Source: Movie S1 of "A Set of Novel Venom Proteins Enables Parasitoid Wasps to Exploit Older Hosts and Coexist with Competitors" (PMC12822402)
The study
The authors compare two parasitoid wasps collected in the same orchard, Asobara japonica (Aj) and Leptopilina drosophilae (Ld). Both lay eggs inside Drosophila melanogaster larvae. They test how each wasp uses younger (second-instar) and older (third-instar) hosts.

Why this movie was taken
It is part of the basic description of how each wasp behaves with hosts of a given age. It shows an Ld wasp (dark, winged) among pale D. melanogaster larvae, most likely second-instar, on a tan surface that is probably fly food. Single colour view in ordinary light, with no fluorescent marker. The host genotype is not stated for the clip; w1118 is the regular laboratory host. No clock or scale bar is visible; real frame timing is not given, and many frames are repeats.

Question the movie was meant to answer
What do the wasp and a host larva do when they meet?

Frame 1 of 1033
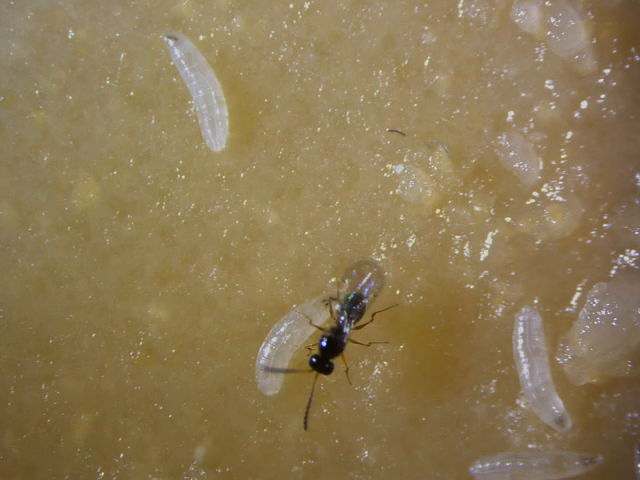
The system is a parasitoid and its host at first contact. A Leptopilina drosophilae wasp, presumably a female, is among feeding-stage Drosophila larvae, most likely second-instar, on what is probably fly food. In related Leptopilina, females find larvae by odour and by probing the substrate, check them with antennae and ovipositor, then pierce the cuticle and lay an egg in the body cavity, usually with venom. The young wasp grows inside the living host, so the host's age sets the resources and immune defences it will meet. A larva can resist by crawling away, bending or rolling, and later by having its blood cells encapsulate the egg. The movie tests the behavioural step: whether the wasp accepts the larva, and how the larva reacts.

Contact has already begun. The wasp stands alongside a curved larva, with the legs of one side on or against it and one antenna extended over its far end, a posture that fits inspection or an early attack. The abdomen lies close to the larva's other end, but wings and body hide its tip, so no ovipositor insertion can be claimed. The host's bend could be defensive or ordinary crawling; one frame cannot decide. The other larvae are out of the wasp's reach and offer a comparison for undisturbed posture.

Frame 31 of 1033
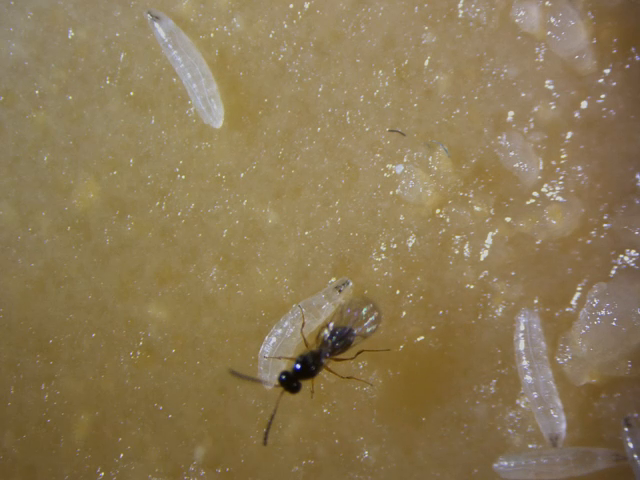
The wasp keeps exploring the larva rather than visibly stabbing it. She steps along its flank toward the rear, keeps her middle foot on its front half, plants her foreleg near its tail and draws her hind leg off the head end, while one antenna sweeps from across the tail to beyond it. Antennal tips and feet carry taste and touch sensors, so she is probably sampling cuticle chemistry and movement. Her abdomen now lies beside the front half of the host, with no clear downward bend or visible ovipositor, so egg laying remains unshown.

The larva's dark mouthparts emerge from beside her wings, identifying that end as the head and the end under her antenna as the tail. Its head end stretches forward about twice as far as its tail follows, so the body lengthens and partly straightens, without rolling. This could be mild withdrawal, but it also fits the extension phase of crawling, driven by body-wall muscle waves. The untouched larvae move too, so contact need not be the cause.

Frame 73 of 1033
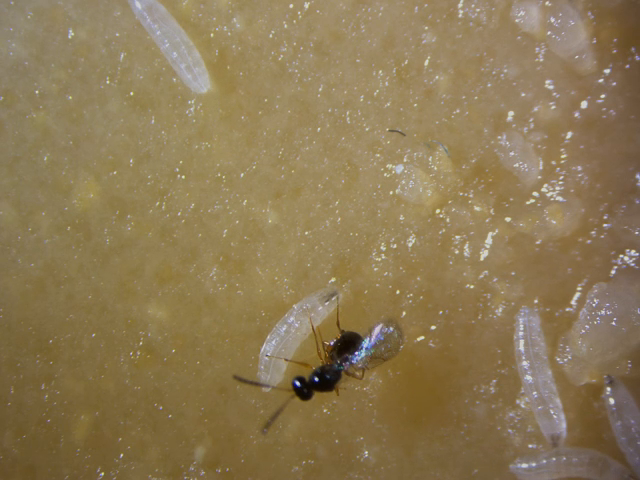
The wasp switches from inspecting the host to attacking it, and probably brings out her ovipositor. First she sets her hind leg across the larva's head end, so three legs on that side now reach along its body from tail to mouthparts. From about frame 57 a thin, unjointed shaft appears between her middle and hind legs. Her abdomen then swings out from beneath her wings and curls toward the larva, and by frame 73 the shaft's far end reaches the host's flank, about a third of the way back from the head. All three legs on that side can be followed separately, so the shaft is unlikely to be one of them. In Leptopilina heterotoma the ovipositor tip carries taste sensors, and hosts are accepted or rejected within seconds of insertion (PMC4605743), so she may be testing before laying. The tip is hidden at the flank, so a puncture is not shown.

The larva draws its head back slightly and stays bowed, with no rolling or escape, while a distant larva crawls on. Its staying put could reflect leg restraint, weak detection of the threat or a pause in crawling; venom paralysis would be premature.

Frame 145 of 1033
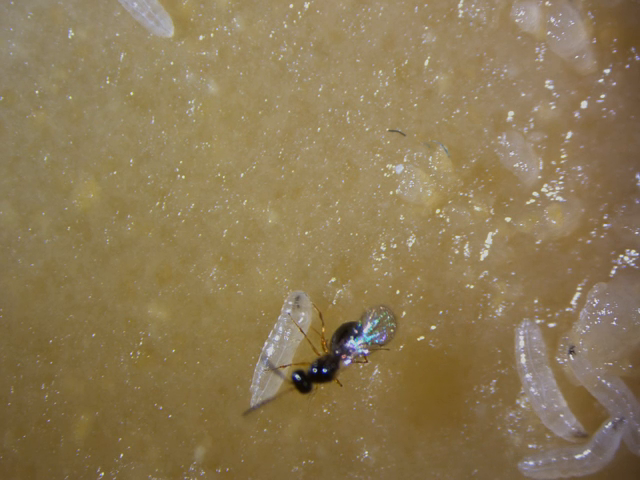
The wasp keeps hold of the host by what is probably an inserted ovipositor, although her abdomen relaxes. The abdomen swings back toward the line of her thorax early on, and as it goes the shaft separates from her middle leg as a smooth, unjointed arc from near the abdomen's base to the host's flank. Drawing the abdomen back while the shaft stays put is what an ovipositor lodged at its tip would allow. A far-side leg passing beneath her is less likely, because the arc shows no joints and starts at the abdomen. Three legs remain on the larva and her antennae sweep around its tail, so she is probably probing inside while still sampling outside. The tip is hidden, so neither entry nor egg is shown.

The larva is clearly not paralysed. It first stretches its head past her hind leg, then pulls its mouthparts in and swings the blunted front end away from her abdomen, so the bowed body straightens. Body-wall muscles, contracting unevenly between the two sides, probably drive this turn. It could be a response to the stab, but larvae also retract and swing their heads while exploring, and untouched neighbours are bending and crawling too. There is still no rolling or escape.

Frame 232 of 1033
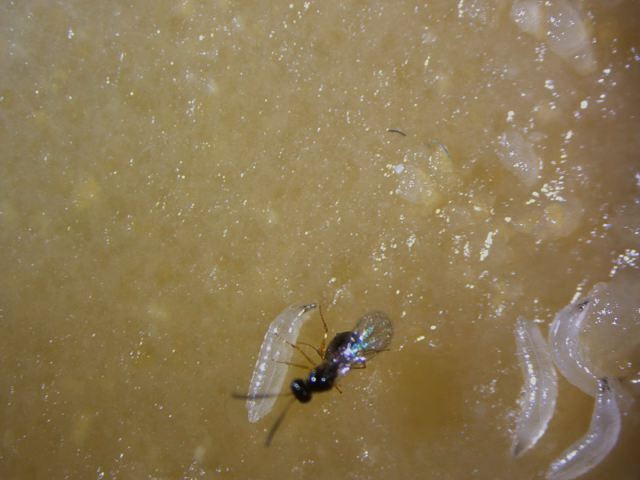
The wasp stays coupled to the larva, probably by her ovipositor, and the larva starts backing and bending without breaking free. It first stretches its head forward. It then shortens, its tail slides slightly rearward, and finally its front end bends sharply toward the wasp, bringing the mouth hooks close to her hind foot. The arc from her abdomen meets the flank a little over a third of the way back from the head. In attacks by the related L. boulardi, backing and writhing are commonest when the wasp strikes the front segments (PMC3808285), so this could be a response to the ovipositor. Untouched neighbours also bend, so ordinary exploration remains possible.

The wasp drifts rearward with the host. Her foreleg moves from near its tail to its front half, her hind foot lifts briefly and returns, and her antennae sweep and finally spread widely. The arc persists through these steps, which no leg could do while the others move separately, so the ovipositor reading gains support. Her abdomen needs no renewed bend if the tip is already lodged. Entry and egg stay hidden, and the larva's vigorous bending argues against paralysis.

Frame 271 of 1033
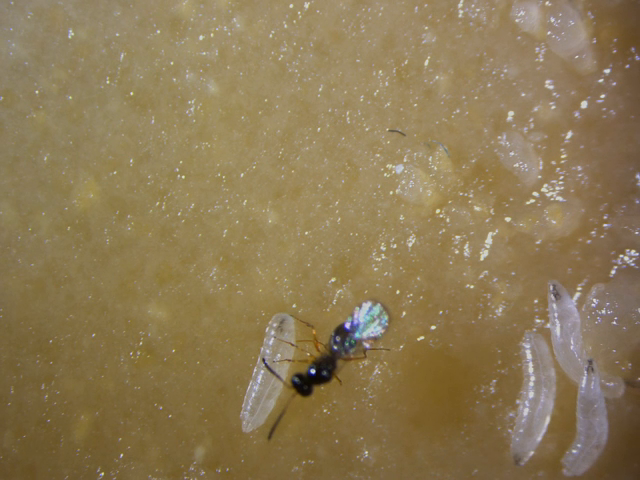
The larva reverses its head bend: after holding its front end toward the wasp at first, it pulls in its mouth hooks, blunts its head and straightens while its tail slides rearward. Longitudinal body-wall muscles probably shorten the front segments while the body backs up. An ovipositor in the front half, or her hind foot at the head, could prompt this, but the pause-and-retract phase of exploration would look similar. There is still no rolling, and such coordinated movement argues against paralysis.

The wasp keeps hold with three legs and samples with her antennae in turn: one tip dips beside the tail, then the other moves forward to the mid-flank. Her abdomen swings away from the larva and into line with her thorax, yet the thin arc still spans from its base to the same part of the flank. A shaft that stays fixed at the host while her abdomen turns is probably a lodged ovipositor, so she is more likely probing or passing an egg than waiting to strike. Its tip is still hidden, so neither entry nor egg laying is shown.

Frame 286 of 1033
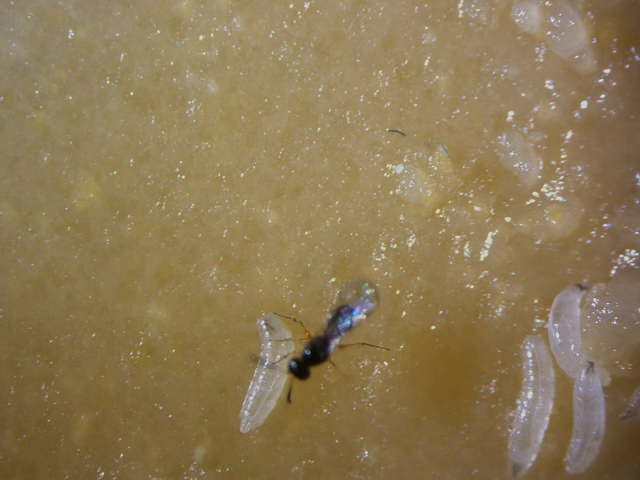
The wasp changes from close sampling to a raised, braced stance while her probable ovipositor stays in the host. Her body shifts back toward the host's head end and her far-side hind leg straightens outward. Both antennae lift from sampling, one held across the host and the other drawn in. Head and thorax also blur, which fits rising toward the lens on planted feet. The abdomen stays in line with the thorax instead of curling toward the larva. The thin shaft still reaches the flank, now running close beside her middle foot and harder to separate from it, so the rise looks more like bracing around a lodged shaft than preparing a first strike. She may be changing its angle or depth, or simply rebalancing as the host moves.

The larva keeps its tail in place and bends its front end away from her, kinking near her middle foot, which is also where the shaft meets it. Stronger muscle shortening on the far side probably drives this. It could be a response to the shaft, but an untouched neighbour makes a similar head bend, and there is still no rolling or escape.

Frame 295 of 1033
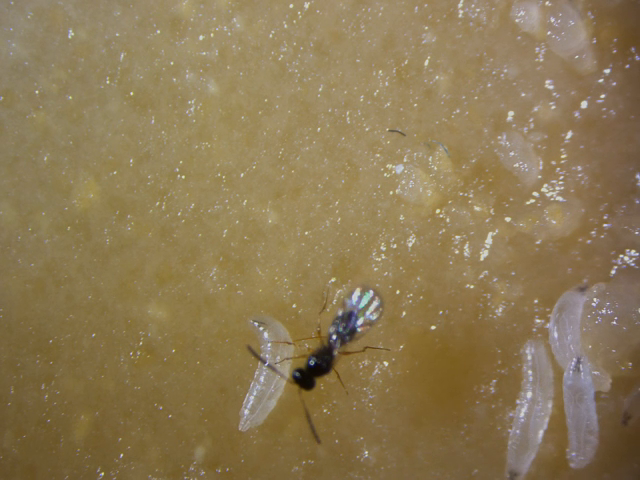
The wasp rebalances around the host without letting go of it. After a brief further lift and tilt she settles lower, then takes her hind foot off the larva's head end and sets it back beside her own abdomen, so only two legs still reach the host. With the hind leg out of the way, the slender shaft shows plainly between her abdomen and the flank, so the probable ovipositor has stayed in place through the lift and is now separable from every near-side leg. Her head and thorax shift slightly away, and her abdomen stays in line. Her antennae reach out again, one across the larva and one ahead, so she is probably still sampling rather than leaving. The tip remains hidden at the host's flank.

The larva curls its front end further from her, with the tail in place, through stronger shortening of far-side body-wall muscles. Its bend may have pulled the head from under her foot, or her release may have freed it; both change almost together. It neither rolls nor crawls off.

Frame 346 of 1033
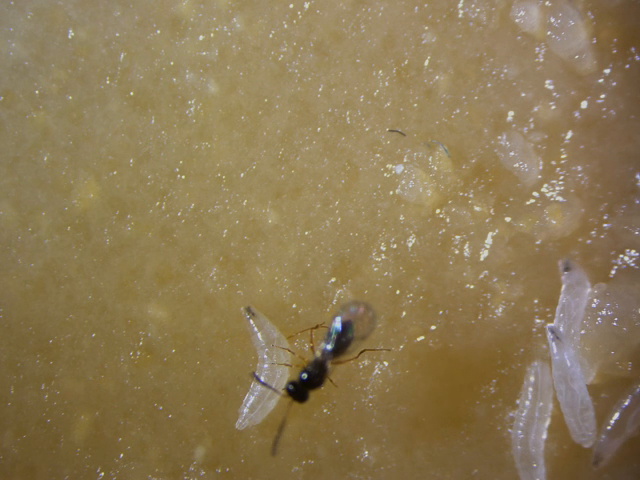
The wasp holds her position with what is probably an inserted ovipositor. She tilts and shifts slightly tailward early on, then keeps her near-side hind leg folded up beside her abdomen, clear of the host, so only two feet remain on it. The slender line that reaches the flank from her abdomen is therefore not this leg: it runs on past the folded leg in a smooth arc. She then barely moves apart from sweeping her antennae, one over the host's rear half and one ahead. Her wings lose focus while her head stays sharp, which fits a raised rear. Raising the abdomen lengthens the exposed arc, so she may be changing the shaft's angle or depth. Entry and egg passage stay hidden.

The larva uncurls its head and extends it forward, probably by relaxing the far-side muscles, then holds a shallow bow with its tail in place. Its later stillness contrasts with crawling neighbours. It could be a pause, a response to touch or the first sign of restraint; the moving head makes full paralysis unlikely.

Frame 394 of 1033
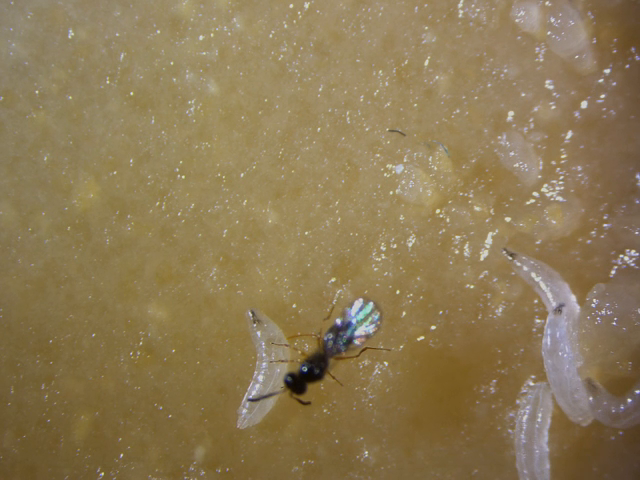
The wasp settles into what looks like sustained probing or egg laying, because the slender link to the host persists while her near-side hind leg moves freely. That leg lifts and swings back beside her wings, while the arc still runs from near the base of her abdomen to the larva's flank, next to two planted legs. With the leg swinging clear, the arc can be followed almost onto the abdomen and shows no joint, so it is very probably her ovipositor shaft. A far-side leg passing beneath her is now unlikely, though neither its tip in the cuticle nor an egg passing is visible.

Her raised rear then lowers as her wings come into focus, which shortens the exposed arc. That could push the shaft deeper or simply change its angle. Both antennae draw in before one reaches over the host's tail again, so outside sampling has not stopped.

The larva briefly extends its head, then retracts it, but otherwise holds its bow while a neighbour crawls. Its moving head rules out complete paralysis.

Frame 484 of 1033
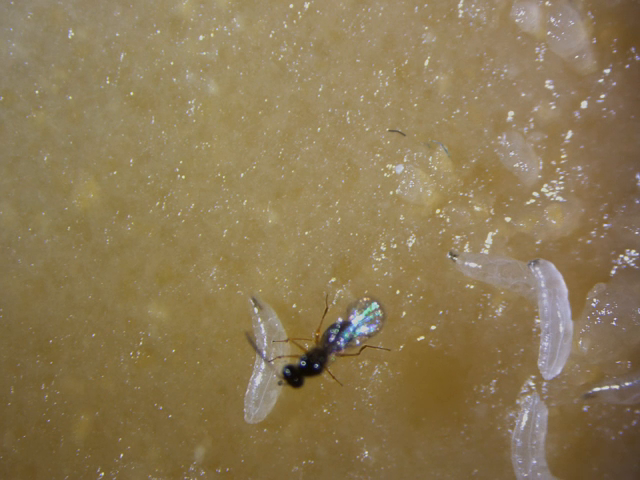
The wasp seems to keep the host tethered, probably by her ovipositor, while the host tries part of a crawl. Her near-side hind leg stays lifted, then stretches back clear of the larva. Two near-side legs remain planted, and a slender strand still runs from near her abdomen's base to the flank, now partly overlapping one of them. Two far-side legs are also visible, leaving only a far foreleg unaccounted for. That leg would arise too far forward to match easily, so the ovipositor reading is stronger, though entry and egg passage remain unseen. In related Leptopilina, a clip on the ovipositor helps hold a struggling larva. Her antennae alternately lift and return to the host, so external sampling may continue.

The larva first blunts its head, then extends it; later its tail draws in and its rear thickens as the bow eases. This fits an incomplete forward muscle wave and argues against full paralysis. It gains little ground while a neighbour crawls clearly onward, consistent with restraint or a partial slowing.

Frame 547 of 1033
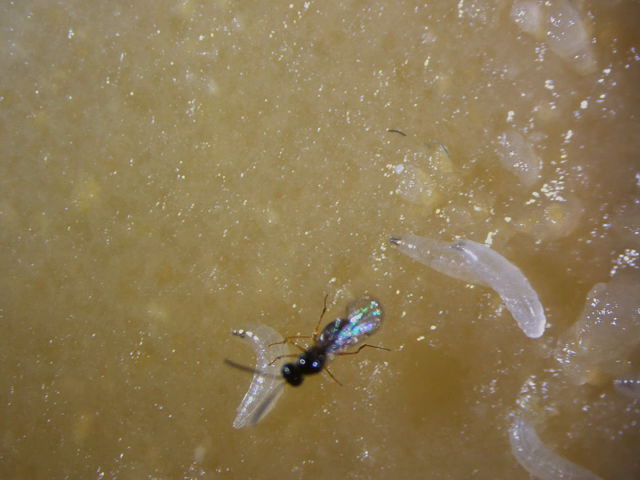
The wasp holds her stance while the host bends around the contact, which strengthens the idea that its mid-body is held. Her two near-side feet stay planted and the slender strand remains beside them, though it overlaps a leg and its tip is unresolved. The larva first retracts its head, then swings it away from her and keeps it there. Its rear narrows and the tail finally shifts away too, so the body forms a C with its mid-flank still against her. Stronger contraction of far-side muscles probably drives this.

In other work, Leptopilina attack excites pain-sensing neurons in the larval skin, producing a C-bend and corkscrew roll. This bend could be a weak version, but no roll follows, and a held head cast is also possible. Meanwhile two neighbours crawl steadily onward, so restraint or partial slowing remains plausible; paralysis does not. Her antennae draw in, then spread again over the host's rear and beyond. Egg passage is still unseen.

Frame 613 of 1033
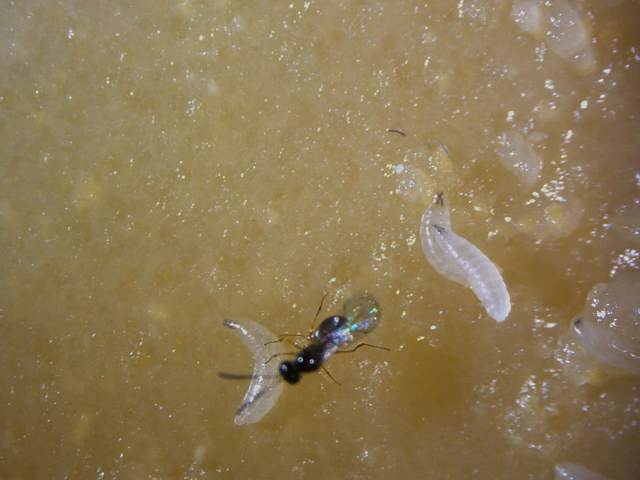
The wasp commits further to an egg-laying-like posture. Early on her abdomen shifts out from beneath the wings toward the host's side and then stays there, while two near-side feet remain planted, the hind leg stays lifted and the slender strand still lies beside the planted feet. This could reflect abdominal muscles steering or pushing a shaft already in place, so sustained probing or egg transfer is now more likely than external inspection alone. Rebalancing remains possible, and neither entry nor egg passage is visible. One antenna meanwhile moves onto the host's tail.

The larva keeps its C-bend with its mid-flank against her, then lengthens its front end while its tail broadens but stays in place. The held bend without a roll weakens the idea of a building escape response and better fits a crawl attempt or head cast around a restrained middle. Front-end movement still argues against full paralysis. The untouched neighbour, probably two overlapping larvae, swings its leading head sharply and moves in the new direction, so turning alone is not evidence of attack.

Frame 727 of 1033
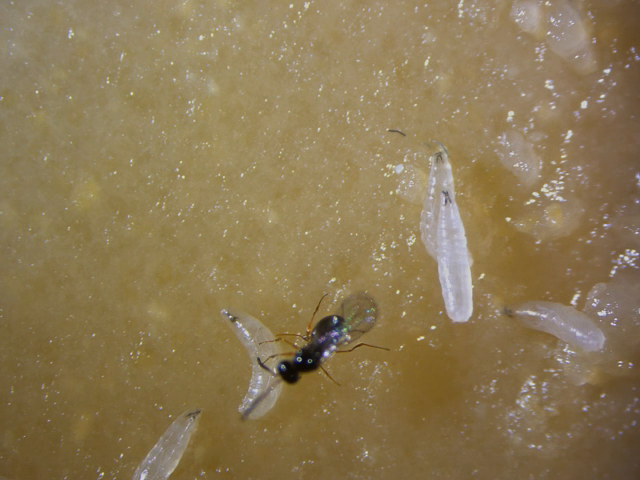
The wasp sustains what is probably internal probing or egg transfer while the host makes repeated, incomplete crawling movements around the contact. Her two near-side feet stay planted, the hind leg stays raised and her abdomen holds its outward position. A slender strand remains near the planted feet, but entry and egg passage are still hidden. Holding still this long favours a maintained ovipositor attachment over a brief aim. At the end, one antenna bends from beyond the host to beside her front foot and the larva's mid-flank, while the other stays over the tail, so surface sampling may continue.

The host draws its head back, stretches it further out than before, then draws it back again, while its middle stays beside her. Alternating body-wall contractions argue against full paralysis, and no roll develops. Two overlapping neighbours, now clear from their separate mouth hooks, also cast their heads with little early progress, so poor progress alone does not prove restraint. Two other larvae crawl into the open, showing that normal locomotion continues nearby.

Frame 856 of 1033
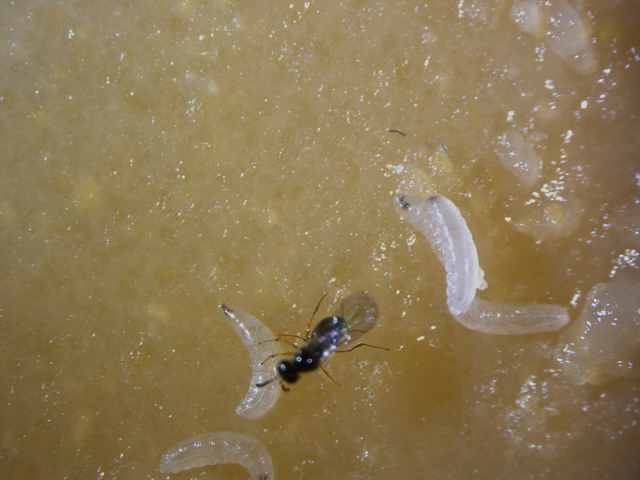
The wasp keeps up what is probably internal probing or egg transfer, and the host has become quieter than before. Her body, two planted near-side feet and raised hind leg hardly shift, so no withdrawal has begun. Only her antennae work, repeatedly reaching over the host's rear and drawing back, ending with one across the larva and the other curled beside her head. This suggests continued sensory monitoring while the ovipositor, if inserted, stays in place; the cuticle entry and any egg remain hidden.

The larva keeps its C-shape, with middle and tail nearly fixed, while its mouth hooks make only small retractions and extensions. Nearby, one larva casts its head, crawls forward and then curls, and another pushes under the overlapping pair's rear ends. That contrast strengthens restraint or partial slowing, perhaps by venom, over a chance pause, though feeding or resting could also look quiet. Head movement still argues against full paralysis, and the absence of rolling means no strong escape response has appeared.

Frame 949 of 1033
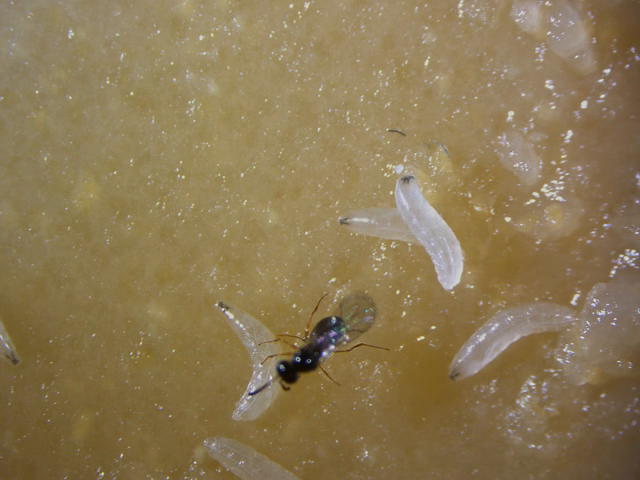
The wasp maintains what is probably internal probing or egg transfer, with no sign of withdrawal. Her body, raised hind leg and two planted feet barely move, while her antennae sweep over and beyond the host before one settles along its rear. Outward stillness does not rule out egg passage: in a chalcidoid wasp, alternating movements of the sliding ovipositor valves pass the egg along the shaft (PMC10408236). Entry and egg remain hidden here.

The host keeps its middle against her as its head and tail stretch slightly farther out, with the bend between them unchanged. Then, from about frame 907, the mouth hooks all but stop moving. The slight stretch shows that its muscles still work, and the lack of progress fits a held middle; the final stillness adds to the case for partial slowing, though a pause is possible. It still does not roll.

Neighbours show the contrast. One curls its head and emerges sideways from beneath its partner, another swings its head free of the pair and turns away, so close contact alone need not immobilize a larva.

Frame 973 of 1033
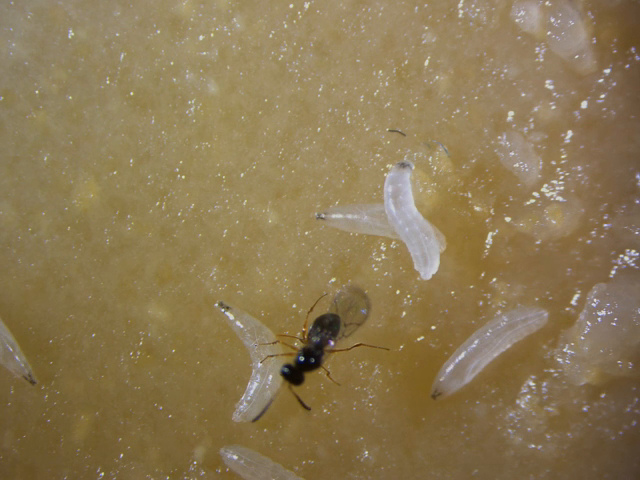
The wasp makes a slow postural adjustment while probably still internally probing or transferring an egg. First she uncurls one antenna and stretches it past the host. Then she pivots on planted feet, her head and thorax turning away from the larva as her abdomen swings slightly toward it; the other antenna shifts from across the host's rear to its edge. With two feet still on the flank and the hind leg still raised, this could redirect a lodged ovipositor or be an early move toward withdrawal. Simple rebalancing would look similar. No shaft is seen leaving, and leg overlap still hides any cuticle entry.

The host hardly answers the shift, holding its bend with head and tail nearly in place. Meanwhile several neighbours crawl onward, including both members of the overlapping pair. The contrast continues to favour restraint, partial slowing or both, but this brief stillness cannot establish full paralysis, and no escape roll appears.

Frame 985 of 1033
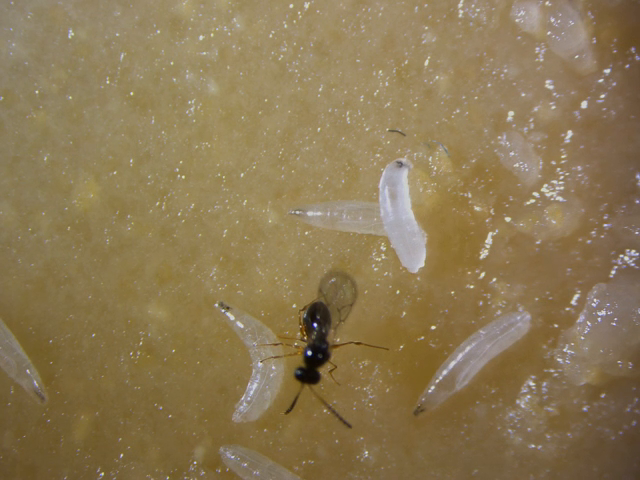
The wasp probably begins to disengage from the host, although her attachment has not visibly broken. After a slow start she pivots quickly, turning her head and thorax further from the larva. Both antennae leave its rear and spread ahead of her, ending surface sampling for now, and her raised hind leg folds against her abdomen. With two near-side feet still planted, a separate thin strand still reaches the flank from near the abdomen's base. Because the folded hind leg can be followed separately, that strand is more likely the ovipositor, though its entry point remains unresolved. She could be freeing the shaft, or swinging her body around it to redirect it; no withdrawal or egg is seen.

The host scarcely moves, so the pivot puts little visible pull on its body wall and triggers no roll. Nearby larvae stretch and crawl onward. Its quiet despite her turn adds some support for partial slowing, but a pause remains possible.

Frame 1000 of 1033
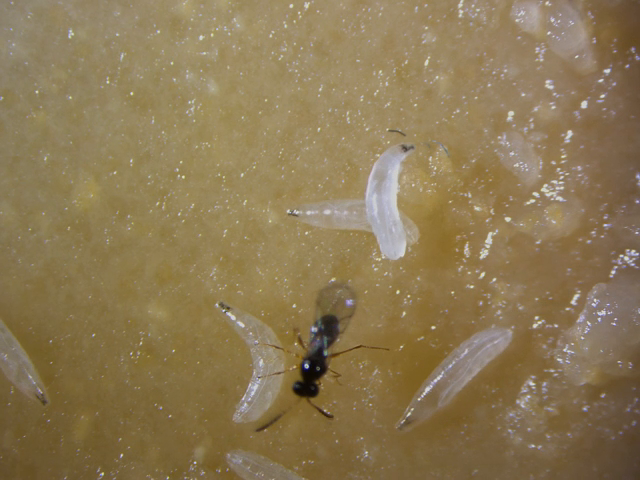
The wasp probably withdraws her ovipositor here, ending a long bout of internal probing or egg transfer. After a slow start her abdomen swings back beneath the wings and into line with her thorax, and the separate strand from near its base to the host's flank is no longer distinct; only two near-side feet still reach the larva. Her hind leg, raised for so long, stretches back along the wings and then swings forward and partly folds beside her abdomen. This sequence favours freeing the shaft over redirecting it, although the exit itself and any egg remain unseen. One antenna now reaches past the host's tail while the other bends in, so she may be resuming surface sampling.

The host keeps its C-shape with head and tail almost fixed, even though the probable tether is gone. That shifts the balance from restraint alone toward temporary slowing, perhaps by venom, though her feet still touch it and a pause is possible. Nearby larvae keep bending and crawling.

